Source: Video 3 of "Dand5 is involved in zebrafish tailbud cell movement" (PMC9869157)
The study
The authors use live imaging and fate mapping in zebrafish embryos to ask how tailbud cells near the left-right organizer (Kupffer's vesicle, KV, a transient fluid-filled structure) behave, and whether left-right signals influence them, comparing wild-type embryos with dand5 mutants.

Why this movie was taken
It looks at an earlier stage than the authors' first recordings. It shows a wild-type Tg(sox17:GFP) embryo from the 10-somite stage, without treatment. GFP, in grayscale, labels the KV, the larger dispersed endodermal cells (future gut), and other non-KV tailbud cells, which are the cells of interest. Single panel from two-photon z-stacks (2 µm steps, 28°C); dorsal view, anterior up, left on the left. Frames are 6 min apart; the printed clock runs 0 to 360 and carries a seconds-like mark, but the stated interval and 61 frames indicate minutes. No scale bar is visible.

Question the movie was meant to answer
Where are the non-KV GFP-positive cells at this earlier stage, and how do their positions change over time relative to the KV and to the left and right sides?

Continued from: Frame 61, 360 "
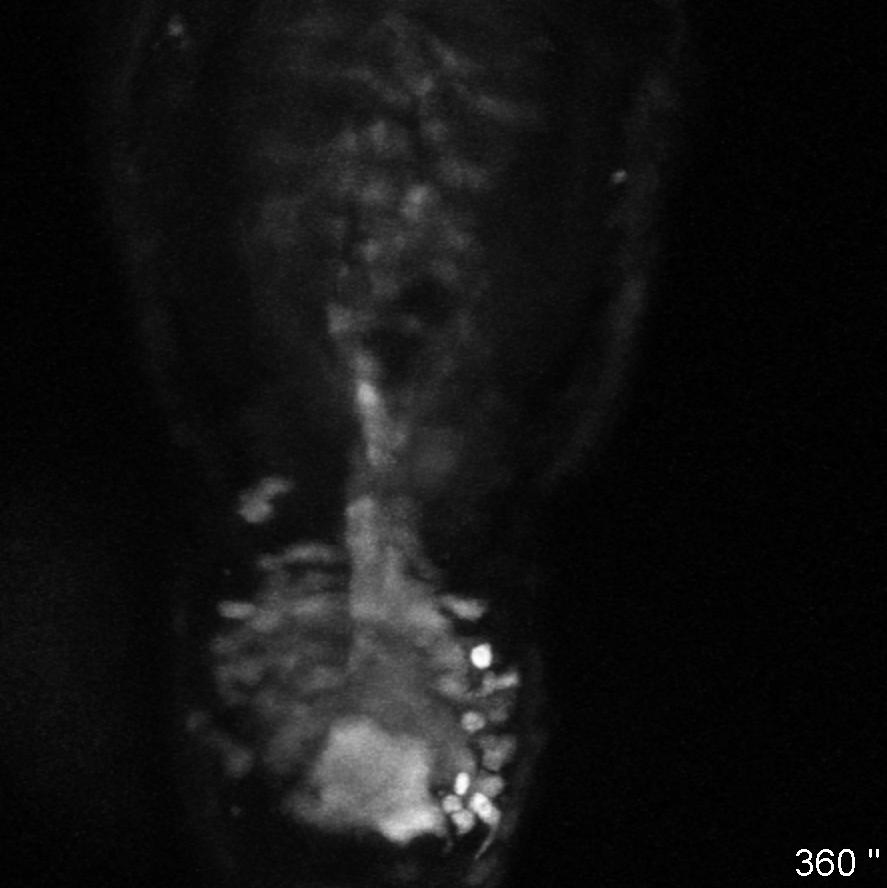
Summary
The tailbud extends the body from posterior progenitors while Kupffer's vesicle (KV), its transient left-right organizer, is carried into a cluster of non-KV cells and dismantled. At clock 0, the sox17:GFP-positive KV epithelium surrounds a probable lumen, with the compact cluster just behind it. The KV then moves posteriorly with the endoderm ahead of it while the cluster does not, closing about half the distance between their centres by 126. Its central space shrinks from about 90 and is no longer visible by 174. This suggests lumen collapse, as reported in other embryos at about the 14-somite stage (PMC12211557), although foreshortening could contribute. Small bright bodies appear at its wall from 30-36, probably from dying cells.

As the KV reaches the cluster, labelled cells separate from about 132-144, probably through loosened adhesion, motility and tissue flow. They occupy both flanks by 222-270, and one left cell divides at about 276-294. The KV-containing core dims and moves posteriorly, leaving cells beside and ahead of it, while two lateral strands draw together by about 252-264 and join a midline column that narrows by 360. This fits endodermal convergence and extension towards a gut rod, though GFP alone does not establish each cell's fate.

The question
At this earlier stage the non-KV cells form a cohesive midline group immediately posterior to the KV. The KV closes on this group from the start, and once it arrives the cells leave along both flanks and come to lie beside and anterolateral to the core. A few loosen on the right at 132-144, but far more separate on the left by 174. Both flanks are populated afterwards, yet the left cells keep the more anterior positions: from about 198 an isolated left group stays two to three cell lengths ahead of the foremost right cell, while right cells lie mostly lateral and posterior. This supports bilateral dispersal with unequal anterior reach. Depth, roll, division and probable death prevent reliable counts, paths through the dense core cannot be followed, KV-derived cells may join the fringe, and one wild-type embryo cannot test the influence of left-right signals.

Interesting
First, arrival of the KV may release the cluster: cells stay cohesive while the KV approaches and loosen once it has closed in. Confidence is moderate, because timing alone does not show cause and foreshortening exaggerates the approach. Stalling the KV or ablating it before contact, with three-dimensional tracking, would test this.

Second, the isolated left cells proliferate: one rounds, becomes two and re-elongates at 276-294. I am fairly confident of this division, but where this group came from is not seen, and no side difference in division is shown. Histone-labelled nuclei tracked in many embryos would compare division rates on each side.

Third, elongated non-KV cells lie across the body axis on both flanks at 360, farther anteriorly on the left. They could be joining segmented mesoderm and becoming muscle; KV-derived cells are reported to contribute to notochord and somites (PMC12211557). Confidence is low, because neither segments nor fate is marked. Photoconverting single cells, then imaging with somite-boundary and muscle markers, would test this.

